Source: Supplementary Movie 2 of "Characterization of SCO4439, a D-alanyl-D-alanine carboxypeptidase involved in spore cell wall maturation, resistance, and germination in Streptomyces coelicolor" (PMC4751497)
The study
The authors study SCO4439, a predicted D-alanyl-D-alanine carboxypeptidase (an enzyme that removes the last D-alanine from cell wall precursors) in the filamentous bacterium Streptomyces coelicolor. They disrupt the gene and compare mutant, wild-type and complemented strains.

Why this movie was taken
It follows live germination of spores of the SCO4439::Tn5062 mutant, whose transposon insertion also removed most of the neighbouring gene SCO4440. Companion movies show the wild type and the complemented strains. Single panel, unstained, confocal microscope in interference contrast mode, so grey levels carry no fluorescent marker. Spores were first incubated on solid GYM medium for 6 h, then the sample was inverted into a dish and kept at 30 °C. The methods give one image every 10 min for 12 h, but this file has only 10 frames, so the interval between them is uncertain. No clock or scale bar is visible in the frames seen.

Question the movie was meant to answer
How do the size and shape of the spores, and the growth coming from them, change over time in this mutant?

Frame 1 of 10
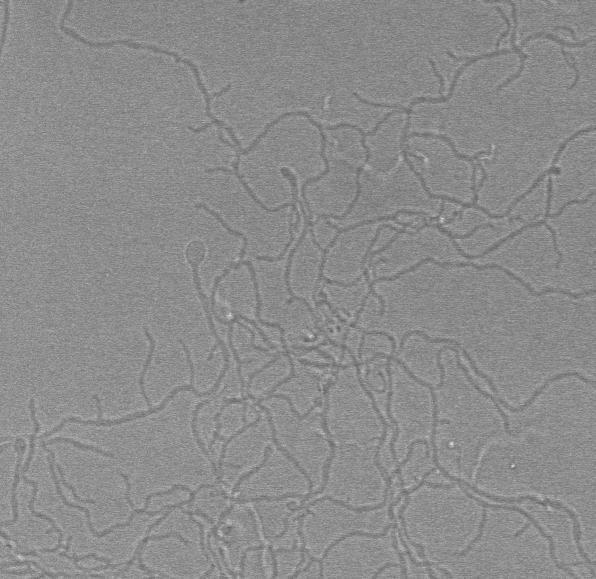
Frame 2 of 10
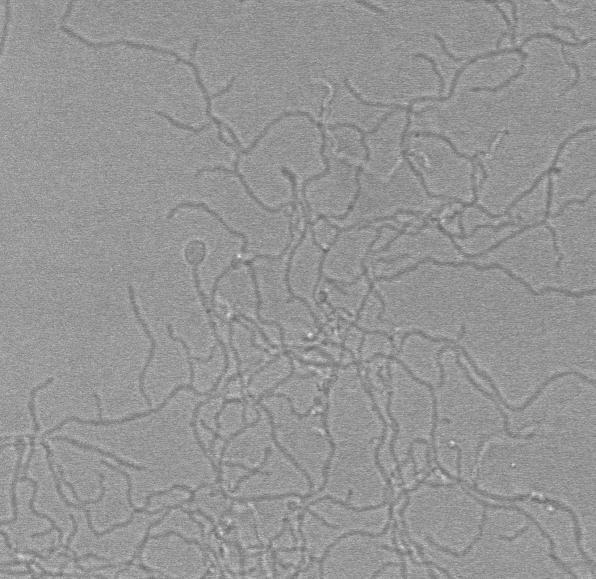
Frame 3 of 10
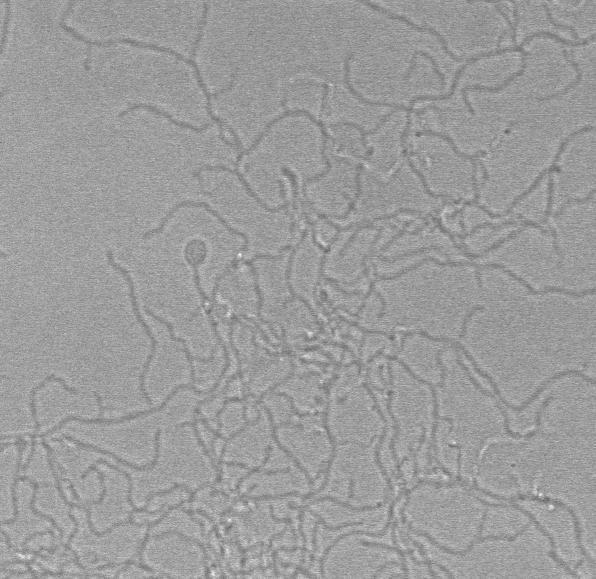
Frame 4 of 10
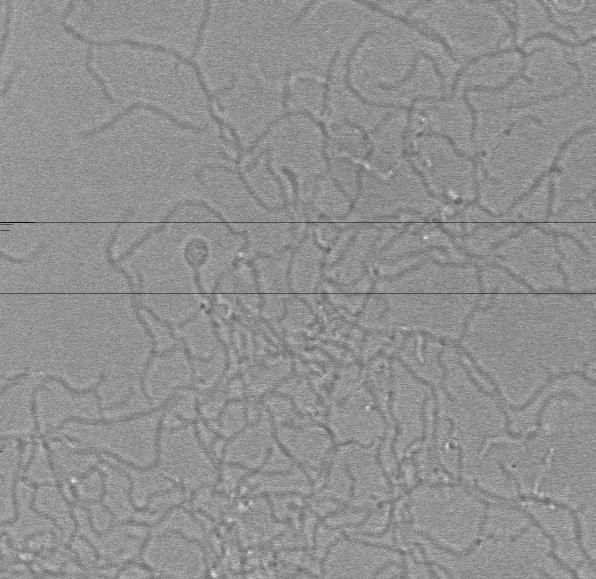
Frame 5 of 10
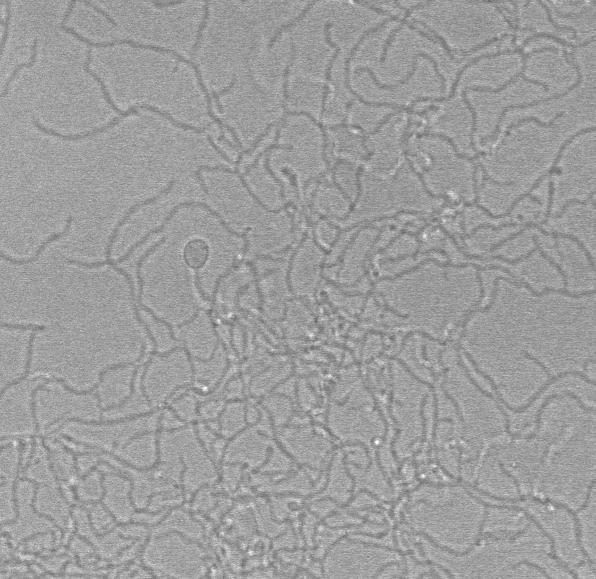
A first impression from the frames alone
A rounded cell swells for several frames without founding a tip, then collapses between frames 6 and 7. Seen: the body stays at the end of its stalk, widens from frame 1 to frame 6 with no outgrowth, is a smaller irregular loop in frame 7, and cannot be traced by frame 8. Hyphae around it extend at even width over the same frames. Known: Streptomyces growth is normally restricted to DivIVA-marked tips, and notable spore swelling at germination is reported for this mutant (PMC12402492). Inference: this cell kept expanding its wall in all directions without polarity until the envelope failed. Slow swelling ending in collapse, well after the colony is established, goes beyond a transient enlargement at germination. It is one cell, and spore and ballooned-tip origins remain open.

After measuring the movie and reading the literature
Mutant spore balloons after sprouting, then suddenly shrinks
One rounded cell of this cell-wall mutant, attached to a filament, swells steadily and then abruptly shrinks; the source paper already shows this same cell and labels the event 'deswelling + lysis'.

Three things cannot be settled in this film: whether the cell's membrane failed (no dye), whether osmotic support would save it, and whether it can be traced to a spore, since filming starts with the stalk in place. What can be settled is size, in one cell.

The mutant lacks a carboxypeptidase that trims cell wall precursors. One rounded body at the end of a filament swells over six frames, wall radius 10.4 to 15.0 px, and shrinks to about 11.4 px in one interval; its width falls from 29 to 15 px. Two other hyphae stay at 4-5 px over the same frames. The field barely moves and fine detail is nearly unchanged across the drop. The weak points are that the frame 7 ring exceeds most but not all random positions, a whole-field scan does not rank it in the top six there, and nothing can be measured after frame 7. Its disappearance by frame 8 is therefore no evidence of bursting. The interior pales one frame before the drop.

A second balloon, in the partly complemented strain of Movie 4, does the same and leaves a pale ghost in all six later frames. That is 2 of 2 clear balloons followed, and 1 of 3 other movies. The wild-type and complemented films end too early to be controls at this stage. The paper's still images fill that gap: at 15 h, swollen bodies are seen in the mutant and partly complemented strain but only small ones in wild type and the complemented strain.

The source paper reports the finding. Figure 1n shows this cell at 2.7, 3.9, 4.5 and again 2.7 µm under 'deswelling + lysis'. The text says swelling continues after the germ tube emerges, affects all mutant spores at 15-18 h, and is followed by dye entry. The Discussion proposes osmotic lysis and Figure 7 draws it. A later paper on the mutant adds round cells in sucrose medium, some of which lyse.

One correction to the first reader: if the stalk is the germ tube, as the paper holds, the cell did found a tip. Envelope failure is inferred from the paper's staining, shown there as one example without a count of lysed spores. Wall expansion 'in all directions' is untested; Figure 6 shows several wall spots around a swollen body, but passive stretching is equally open. The event is real and already published.

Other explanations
1) Focus or z-drift produces the apparent shrinkage: about 0.05. For: single plane, contrast varies. Against: fine detail is steady from frame 6 to 7, and the Movie 4 ghost persists with fine detail at 9.40 and 9.29 across its collapse. No z-stack exists, so it is not excluded outright. 2) Ballooned hyphal tip or branch, not a spore: about 0.1. For: the stalk is already there in frame 1; Fig. 1n at 7 h and at 14 h is not shown to be one cell; the same mutant's hyphae bulge in sucrose medium. Against: Fig. 1g-l, Fig. 6e-j and the 8 h and 15 h master images show rounded bodies on germ tubes or among hyphae in this mutant, while 15 h wild-type images show only small ones. 3) Deflation with an intact membrane, as in wild-type deswelling: about 0.2. For: no dye in the film. Against: PI entry in Fig. 1p, one example. 4) Masking by overgrowth: explains frames 8-10, not the smaller loop in frame 7.

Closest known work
PMC4751497 (source, opened): same cell, same event, same reading, with PI staining and population diameters. Nothing is left as new except the frame-by-frame size curve. PMC12402492 (opened, passages): same mutant; cites notable spore swelling; reports hyphal bulging, large round cells and lysis of some under 0.64 M sucrose. Differs in medium and structure. It finds SCO4440 complementation lowers the altered muropeptides, while the 2016 paper found swelling complemented only by fragments with SCO4439. PMC5693915 (opened, word search only): germination review, no match for SCO4439, deswelling or carboxypeptidase. PMC11481543 (not opened, abstract only): S. venezuelae cglA mutant with enlarged hyphae; different gene and structure.

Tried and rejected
Drift, gross focus loss and noise as causes of the frame 7 shrinkage. Ring fits in frames 8-10 lie within the null and are not used. An automatic tracker in Movie 4 locked onto a dark granule; those later values were replaced by hand-centred fits. A whole-field ring scan for other balloons was not specific among crossing hyphae. Stalk narrowing in frames 6-7 is confounded by a neighbouring hypha. Movies 1 and 3 stop too early to be late negatives.

